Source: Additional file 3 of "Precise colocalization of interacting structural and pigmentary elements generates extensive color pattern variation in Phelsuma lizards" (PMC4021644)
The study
The authors combine histology, electron microscopy, spectroscopy, optical measurements and numerical modelling to ask how pigment cells and iridophores (cells without pigment that hold transparent guanine nanocrystals and can produce structural colour by light interference) contribute to skin colour in five Phelsuma species.

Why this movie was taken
It tests the physical origin of the structural part of the green skin colour. A skin sample of P. grandis individual 2 was filmed after its yellow pigments had been removed, while pressure was applied by hand with tweezers. Single panel, colour CCD camera on a stereo microscope; colours are those of the skin itself, with no fluorescent marker. Both green and red-brown areas are in view; the paper does not describe the red-brown area in this movie. The movie opens with a title card reading 'Mechanical Pressure, P. grandis #2, Speed x1 (real time)'. No clock or scale bar is visible in the frames supplied, and duration and scale are not stated.

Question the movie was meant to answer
Does local mechanical pressure affect the colour of the depigmented skin, and if so how, where, and what happens once the pressure is released?

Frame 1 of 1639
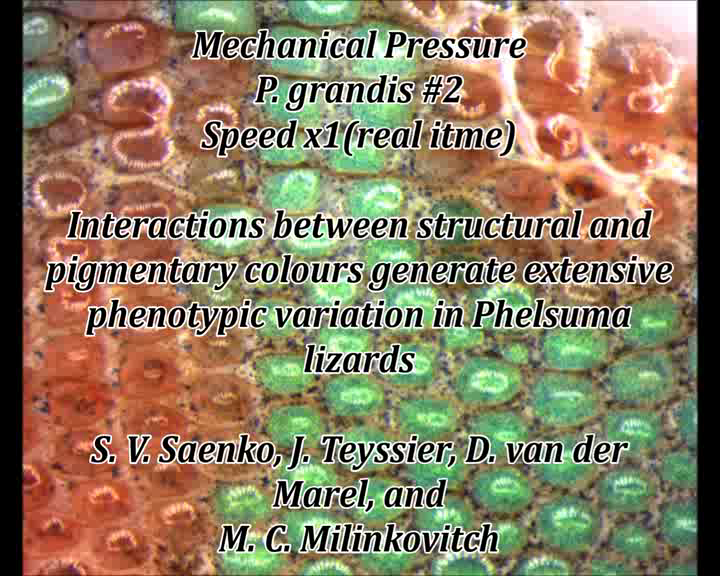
This is a piece of day gecko skin whose green scales reflect light from iridophores. In these cells, stacked transparent guanine nanocrystals alternate with cytoplasm, and the spacing and thickness of the layers select which wavelengths interfere constructively. In intact lizard skin, yellow pigment cells typically lie above the iridophores and absorb short wavelengths, while melanophores beneath absorb stray light. Here the yellow pigment has been removed, yet the scales still look green, consistent with a substantial structural contribution to their colour.

Pressing tests that idea. If the colour depends on crystal spacing, squeezing the stacks closer should shift reflection toward shorter wavelengths, and elastic recovery should restore it. A remaining pigment should keep its hue. Because this is an excised, chemically treated sample, any rapid shift would probably be passive mechanics rather than a cellular response.

At the start the skin appears to be at rest: no tweezers are in view, and the green scales are similar in hue across the patch. Dark specks in the skin between scales are probably melanophores. Neighbouring red-brown scales probably retain a red pigment that resisted extraction; erythrophores, which carry red pigment, have been described in Phelsuma (PMC5423961). They could serve as an internal comparison. The bright lines winding around some red-brown scales are probably the edge of a fluid film on wet skin, so they say nothing about the tissue itself.

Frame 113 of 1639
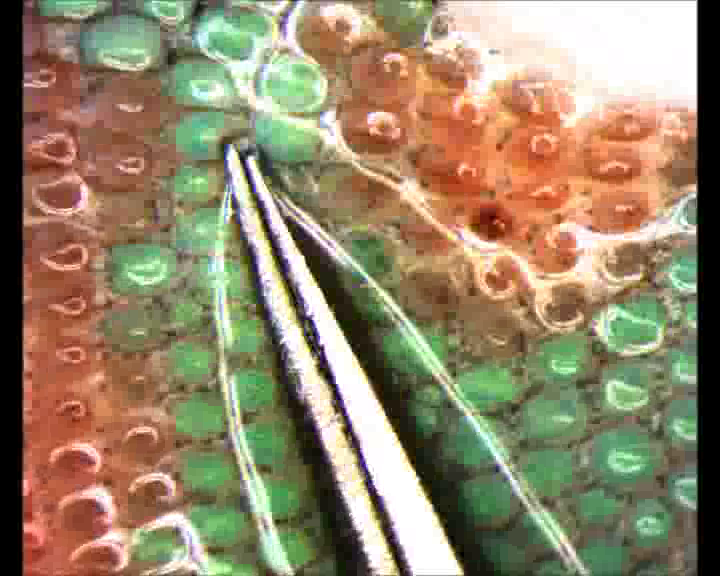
The tweezers have reached the green skin, but the scales still in view show no clear colour response. Those around the tips remain green, including the exposed edge of the scale beside them, and the slightly bluer tint of a few scales just beyond was already present before contact, so it cannot be credited to squeezed crystal stacks. Either the load is still light, or any change in crystal spacing is confined to iridophores under the metal, which cannot be seen. The darker green alongside the shafts is shadow, not a spectral shift. The skin slid as a sheet as the tips settled, so the same scales must be followed rather than the same spot.

The bright lines flanking the tweezers are probably menisci of fluid on wet skin. The similar bright edge on the red-brown scales has moved to the other side of a dark spot, as draining or displaced fluid would. The red-brown scales keep their hue.

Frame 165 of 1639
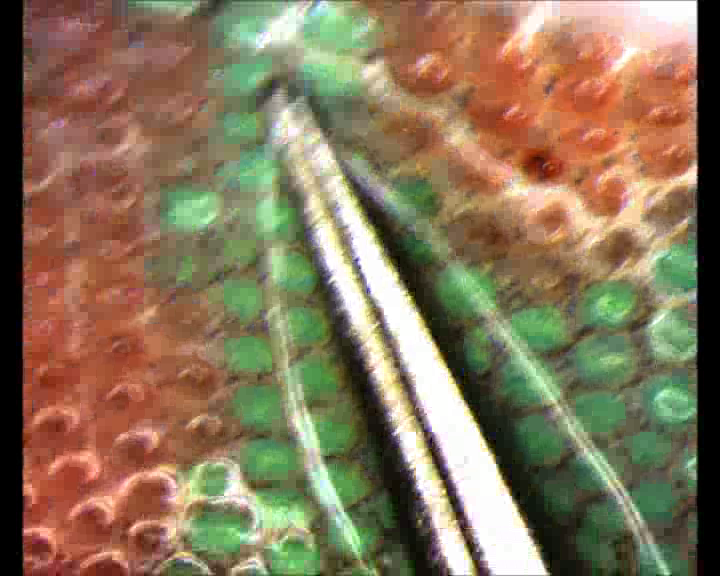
The first hint of a pressure response appears at the tips: the exposed margin of the scale they rest on passes from green to blue-green, while the next scale beyond them keeps its hue. Shadow probably does not explain this, because it darkens other scales along the shafts without turning them bluer. Crystal stacks may therefore be closing up at the edge of the loaded zone. Iridophores farther from the metal keep reflecting green, and those beneath it are hidden.

For most of the interval the skin only rocks by up to about half a scale width. Then, at the end, the green scales, red-brown scales and dark spot shift together with the tweezers by about one scale width, and the tips stay beside the same pair of green scales. Because the scales keep much the same spacing, this is transport of the whole sheet rather than clear stretching. The tips may be dragging the skin by friction or fluid adhesion, or the whole sample may have been moved; the frames cannot separate these. The paler, hazier scales near the tips coincide with blur that also affects the red-brown area, so this is not evidence of a spectral shift.

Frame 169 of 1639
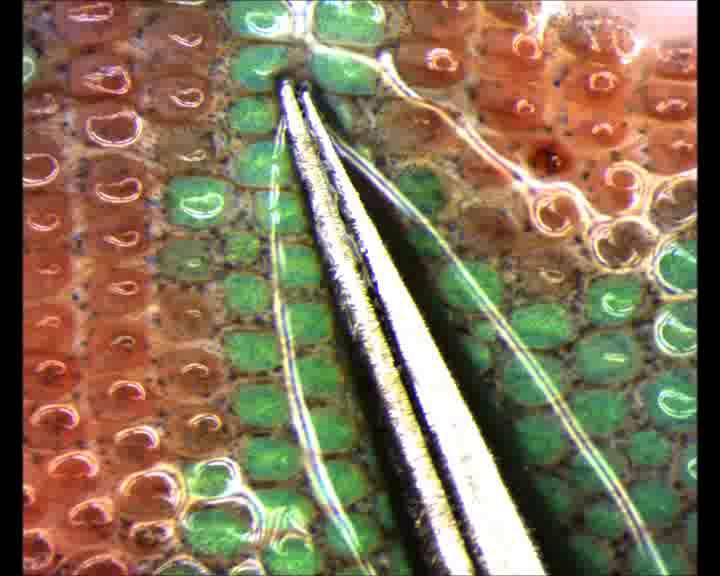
The iridophores show no new pressure response over these few frames. With the skin almost still again, the scales beside the tips come back sharp and green, close in hue to those farther along the shafts. The paleness in the previous frame was therefore blur during movement and image compression, as suspected, and not a passing change in crystal spacing.

The exposed margin of the scale under the tips stays blue-green, consistent with crystal stacks held slightly closer at the edge of the load. The two scales just beyond the tips also look slightly blue-green, but a similar tint was there before contact, so it is weak evidence for squeezed stacks. The scales keep their outlines and spacing, and the red-brown scales keep their hue, so the skin around the tips is not visibly deformed. How hard the tweezers press cannot be judged here, because the shafts hide the skin directly beneath them, where any stronger shift would be.

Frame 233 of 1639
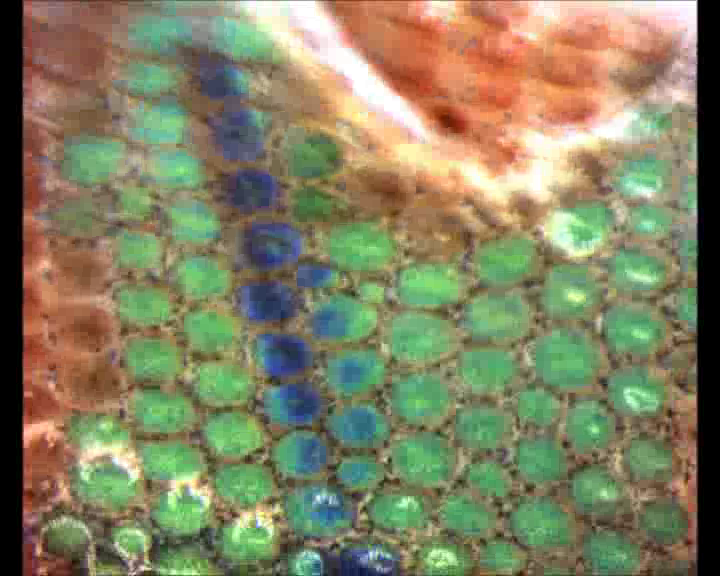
Pressure has shifted the reflection of the green scales strongly toward short wavelengths. While the tweezers are still down, the exposed scale margin beside the tips gains a blue edge. As soon as the metal clears, a strip of scales where the shafts lay is already deep blue to indigo, while neighbours stay green, so the shift arose under load. This is no shadow, as the colour remains without the tool and travels with the scales as the sheet slides.

Most likely the guanine stacks were squeezed, narrowing the cytoplasm gaps between crystals. Some scales are blue on one side and green on the other, so the response follows local load rather than whole scales. The darkest scales may reflect mainly violet or ultraviolet, leaving the dark melanophores to dominate; in the study's companion movie, drying skin likewise passes through blue to near-black.

Recovery has begun but lags behind release: partly affected scales beside the strip fade from dark blue to blue-green, while the darkest row changes little. Such a delay suggests viscoelastic recoil, perhaps with fluid re-entering the iridophores. The red-brown scales keep their hue, but the shafts did not visibly press them, so they are not yet a control.

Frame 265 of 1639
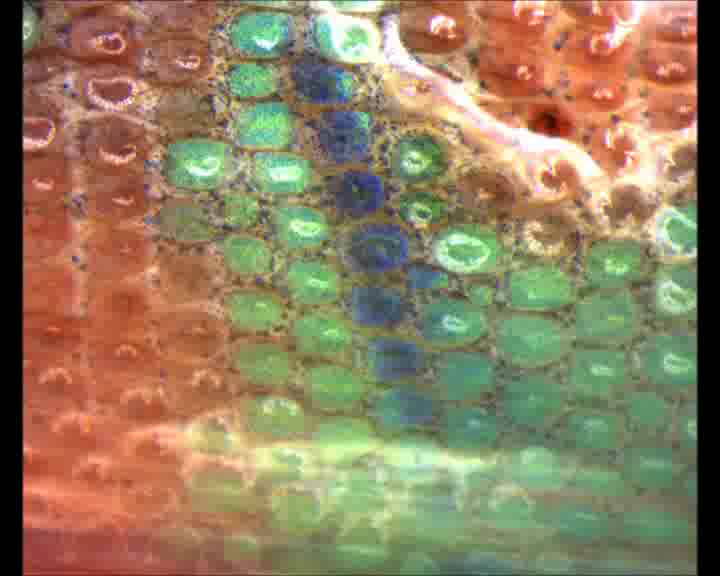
The pressed scales are recovering unevenly: those hit less hard regain longer-wavelength reflection first. With no tweezers in view, the half-blue scales beside the main strip pass gradually to blue-green, and one that was blue on one side is now nearly green throughout. The core row stays deep blue to indigo while the skin is still. Its paler look lower down at the end comes with blur from movement, so it is not secure evidence of recovery there.

This graded lag fits guanine stacks re-expanding passively, probably as cytoplasm flows back between crystals or the surrounding tissue recoils. Heavily compressed stacks may simply have farther to go, but lasting damage cannot yet be excluded.

The sheet then slides by more than one scale width and the blue strip moves with it, keeping the colour tied to the tissue. Surface fluid appears to be draining, leaving glints on many scales, yet unpressed neighbours stay green, so drying alone does not explain the blue.

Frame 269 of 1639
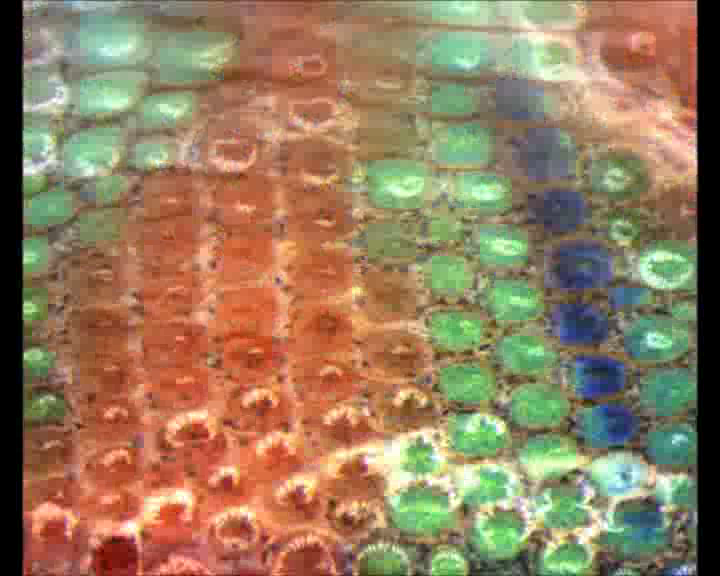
The squeezed iridophores hold their shifted reflection: no further recovery is visible over these few frames. The sheet slides by about three scale widths, and the same row of scales carries its blue with it, so the colour again belongs to the tissue and not to the lighting at one spot.

As the lower part of that row comes into focus, its scales prove deep, saturated blue, confirming that their earlier pallor was blur rather than guanine stacks re-expanding. The upper scales of the row now turn greyish, but that end of the sheet is smeared by the motion, so this is not recovery either.

Farther down the row, scales remain split into blue and green parts, fitting uneven compression within single scales. The slide brings in another green patch beyond the red-brown scales that shows no such dark blue strip, so the strong shift still looks local. Slow recoil of the most compressed stacks probably continues, but lasting damage remains possible.

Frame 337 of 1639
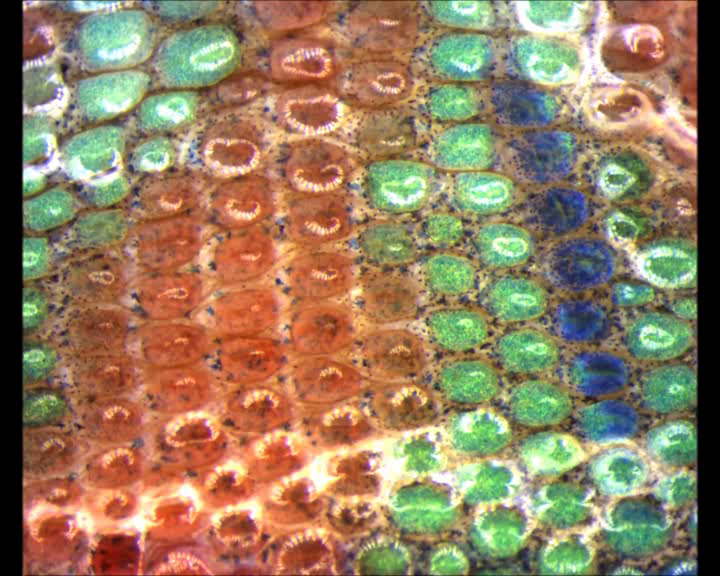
The guanine stacks are still relaxing, and recovery moves in from the lightly pressed margins. While the sheet lies nearly still, the small scale beside the dark row passes gradually from blue to blue-green, its larger neighbours go from teal toward green, and the blue patch in a scale beyond the row's lower end fades to blue-green. The lowest split scale also softens on its blue side. The gradual change, with no new load, fits passive recoil of the layer spacing and makes lasting damage unlikely at these margins.

The core scales remain deep blue. They seem slightly brighter with greenish centres, but sharper focus and surface glints contribute, so their recovery is still uncertain.

Dark specks now resolve within the upper pressed scales, probably melanophores showing through where visible reflection from the iridophores is weak. Unpressed scales show a fine speckle of green and yellow-green points, probably small groups of iridophores with slightly different crystal spacing.

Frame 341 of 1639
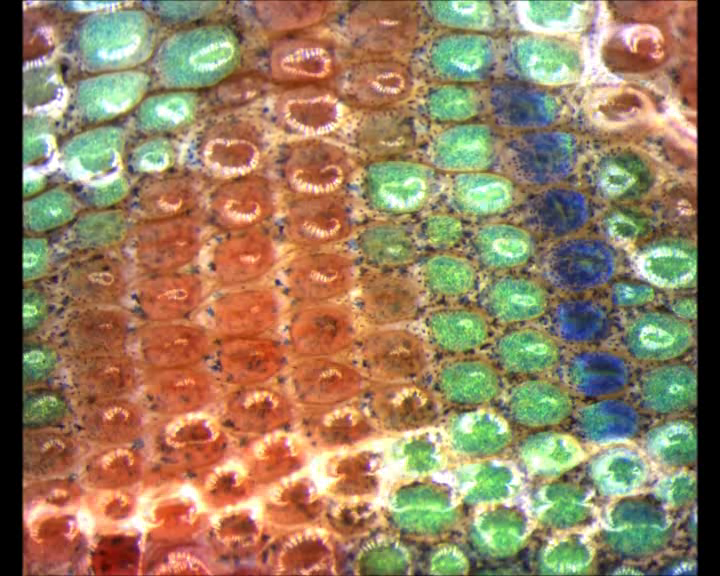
The squeezed guanine stacks show no further measurable recovery over these few frames: the skin lies still, and the core scales stay deep blue, as do the blue parts of the split scales. Since focus and position hardly change, this is a fair comparison, and it means any re-expansion of the layers is too slow to see over so short an interval. It does not show that recovery has stopped.

The greenish centres of some core scales persist without spreading, so they give no evidence of active recovery there. They could mark iridophores that were compressed less, or simply surface reflection. The upper pressed scales keep a green edge opposite their duller, speckled side, consistent with crystal spacing still varying across a single scale after the load has gone. Unpressed green scales and red-brown scales keep their hues.

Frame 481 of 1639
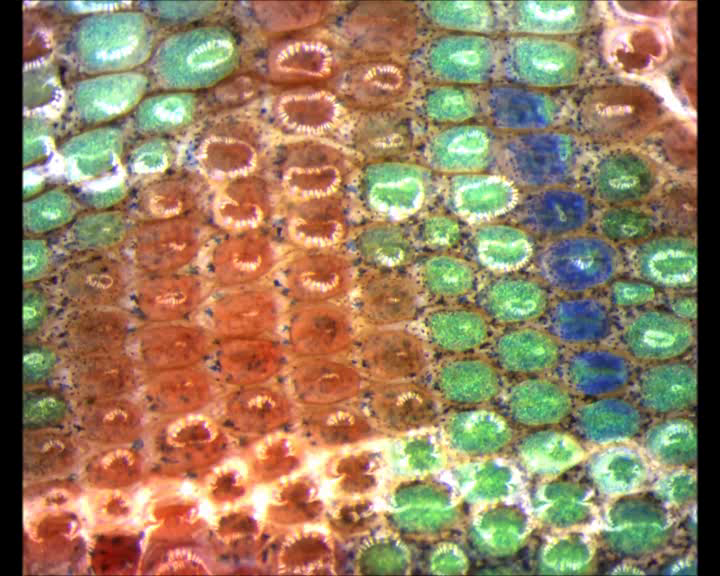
Recovery has now reached the core of the pressed row. Without any new load, its scales brighten gradually from dark indigo to clearer blue, while the small neighbour passes from blue-green to green and the lowest split scale turns mostly teal. The guanine stacks are probably still re-expanding passively, moving their reflection from violet or ultraviolet back into the visible blue. The upper pressed scales fit this: as their blue strengthens, the dark specks stand out less, as expected if iridophore reflection again masks the melanophores below.

The core is therefore slow rather than fixed in its compressed state, though full recovery is not yet shown. The scale above the lowest one stays deep blue, with a greenish band.

The greenish centre of the largest core scale becomes a white glint, so surface reflection contributes there. Surface fluid keeps draining, but drying would be expected to shrink the spacing and deepen the blue, the opposite of what happens.

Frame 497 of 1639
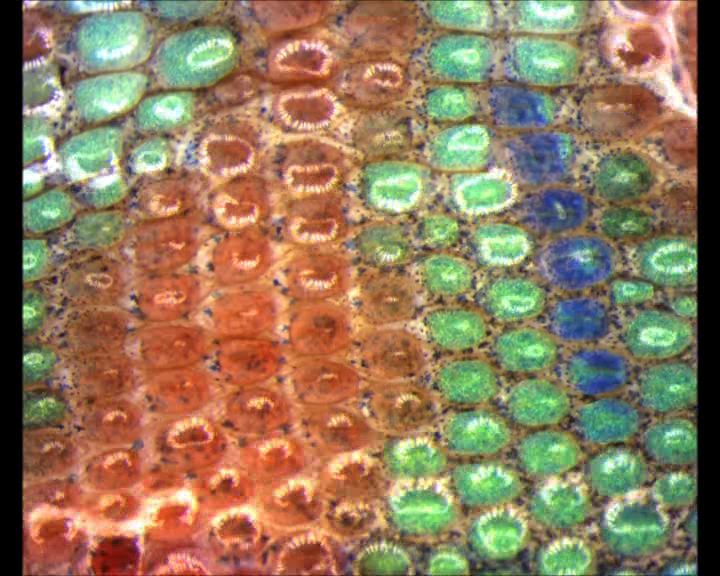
The guanine stacks in the pressed row recover only slightly over this short interval. Its core scales stay blue, the lowest split scale stays teal with a bluer side, and the scale above it keeps its greenish band. Re-expansion is probably continuing, but too slowly to show much here.

What changes, abruptly near the end, is the fluid on the skin. The bright fluid edge leaves the green scales below the row, and scales that looked pale or broken up emerge as whole green ovals. Their pallor was therefore surface reflection. Two of them lie in line with the pressed row and were partly blue soon after release, so their iridophores have already regained most of their spacing beneath the glare; their neighbours were not seen to turn blue.

This makes a useful accidental control: a moving fluid edge changes glare and apparent scale outline but produces no blue, and the pressed row hardly changes hue with it. The glint on the largest core scale weakens and changes shape, also a surface effect, while a faint greenish patch remains beside it, so some less compressed stacks may lie there.

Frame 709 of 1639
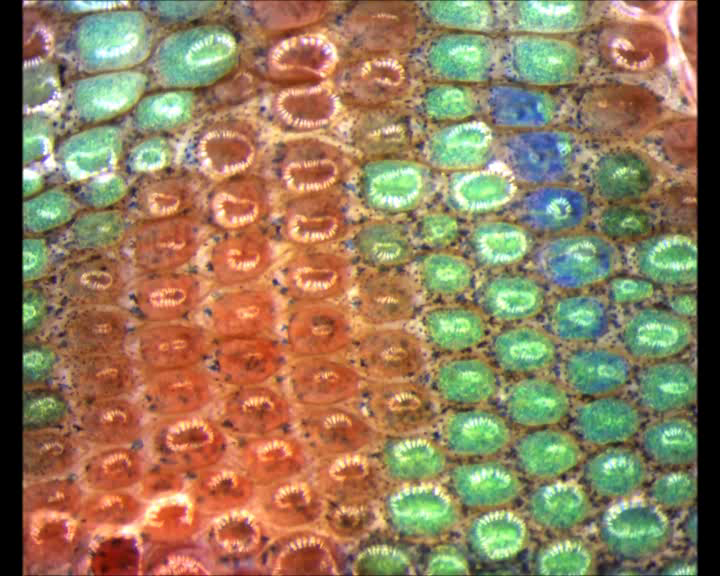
The guanine stacks in the pressed row are now clearly relaxing toward their original spacing, core included. With the sheet still and no new load, reflection lengthens gradually from deep blue through teal to green. The lowest split scale nearly matches its green neighbours, the scale above it turns mostly teal, and the next two become blue-teal. The scales farther up brighten but stay mainly blue, so lasting damage now looks unlikely for most of the row, though still possible there.

In the largest core scale, green spreads out from the patch beside the glint and breaks the blue into islands. That supports true iridophore reflection there, probably from less compressed stacks recovering first, with patches of cells relaxing at different rates. The slow pace fits viscous re-expansion.

Curved glints sharpen on the pressed scales, which might mean their domed surface is rebounding too. Similar glints strengthen on red-brown scales, however, so draining fluid may suffice. Unpressed green scales keep their hue.

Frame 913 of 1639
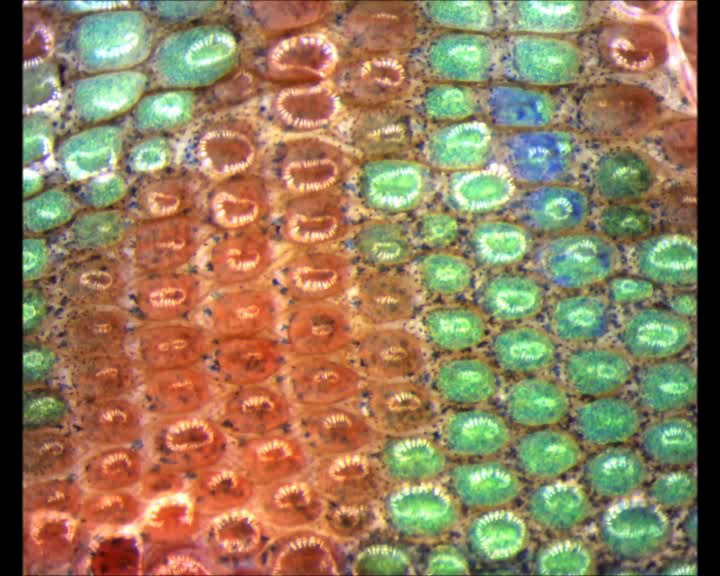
The guanine stacks keep relaxing without new load, and the remaining compression is retreating up the pressed row. The split scale still partly blue earlier is now green like its neighbours, and the one above it is teal-green with blue only along one margin. In the largest core scale, the blue islands shrink where they lie until a few patches near its lower edge remain. This supports groups of iridophores re-expanding at different rates, probably set by how far each was squeezed.

The next scale up now enters the same sequence, with teal spreading outward from around its glint. The two uppermost scales grow a paler, brighter blue but do not turn green, so they lag furthest; lasting damage there is less likely but not excluded.

Several scales keep blue longest at a margin. Tilted layers reflect shorter wavelengths, but unpressed domed scales lack such deep blue rims, so curvature alone cannot explain it. Unpressed green scales hold their hue, arguing against a drift in lighting.

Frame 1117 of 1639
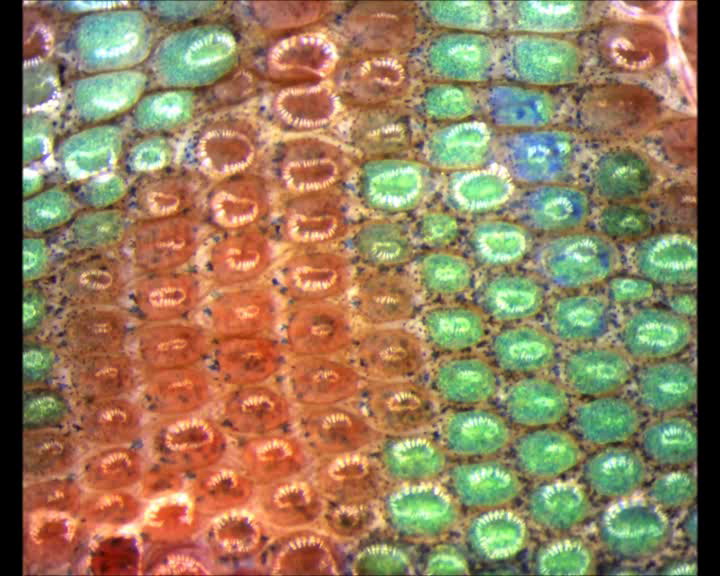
The guanine stacks keep re-expanding without new load, and recovery now extends into the uppermost pressed scale, where blue gives way to teal-green at one end. This weakens the remaining case for lasting damage there. The scale below it is the laggard: it is still the bluest, but now loses blue most quickly, with teal spreading around its glints. The next scale down turns mostly teal, keeping deep blue at one margin, while the largest core scale loses some of its blue islands and holds others in place.

The pace now differs along the row. The largest core scale and the one above it change less than over the preceding stretch of equal length, the uppermost changes at least nearly as much, and the laggard changes more. Slowing in the scales that recovered first would fit viscoelastic relaxation, in which the driving force falls as crystal spacing nears its resting value. The laggard may simply be passing later through the range where blue gives way to green, although hue is not a linear measure of spacing. The persistent patches probably mark the most compressed iridophores, or places where fluid returns slowly. The skin lies still and unpressed green scales keep their hue, so refocusing or changed lighting is unlikely to explain this.

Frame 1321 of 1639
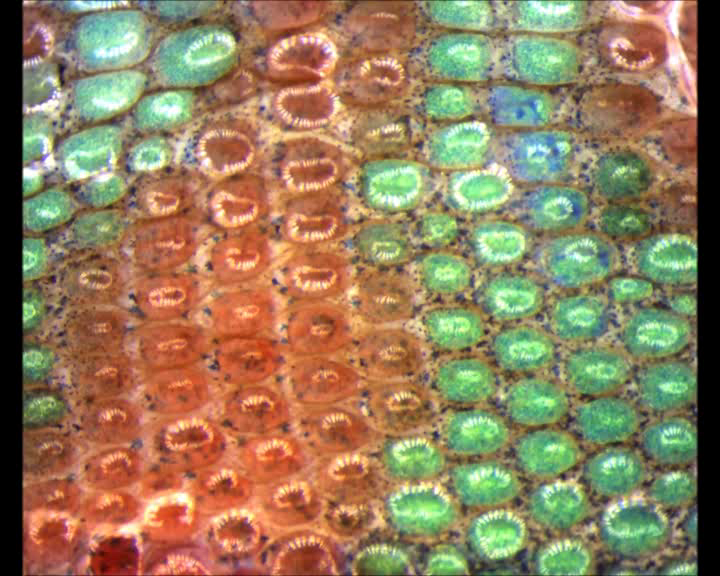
The guanine stacks are still re-expanding without new load, but more slowly. The uppermost pressed scale turns a little more teal, and the laggard below it loses further blue around its glints, so that both are now roughly half blue and half teal. The third scale is greener but still blue along one margin, and in the largest core scale the remaining islands fade a little without moving.

Because unpressed scales keep their hue, this drift probably reflects layer spacing rather than surface fluid or lighting. The change is smaller than in the preceding, equally long interval in each of the upper scales still visibly recovering, now including the laggard, which strengthens the case for decelerating viscoelastic recovery. The persistent patches are probably the most compressed iridophores. They may finish later or keep a small permanent set, and the skin so far cannot tell us which.

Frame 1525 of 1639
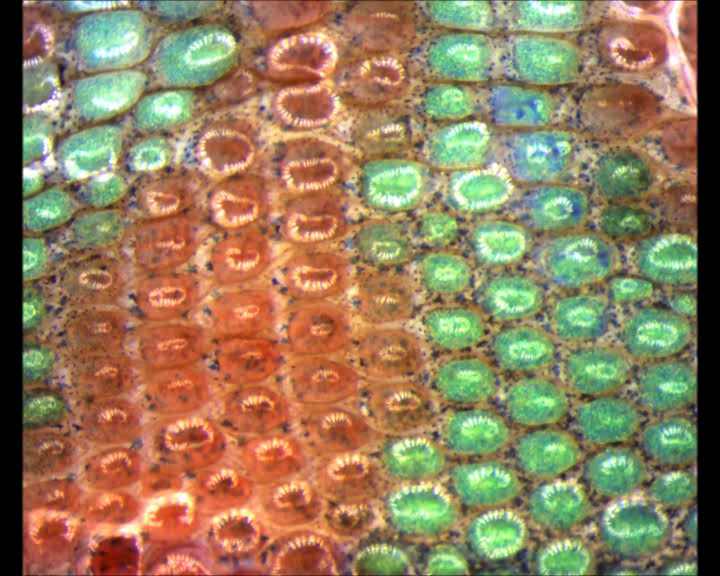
The guanine stacks in most of the pressed row have almost stopped changing, but the laggard scale just below the uppermost one is still slowly recovering. It loses a little more blue around its glints, a small change but larger than the flicker between frames, while unpressed scales hold their hue. The uppermost scale keeps nearly the same mix of blue and teal, the third its blue margin, and the largest core scale the same few faint islands. The lower scales remain green like their unpressed neighbours, apart from a thin bluish edge on the one just below the largest.

This near-plateau extends the slowing seen before. Most iridophores have regained close to their resting layer spacing, so for them the compression was largely reversible. The stable patches probably hold the most heavily squeezed cells, where crystals may have been displaced or tilted or lost fluid has not returned. A small permanent set is now more plausible there, though very slow recoil would look the same over this interval. The laggard's continued drift shows that late recovery is still possible. Red-brown scales also hold their hue, but without being visibly pressed they cannot show how pigment colour responds to load.

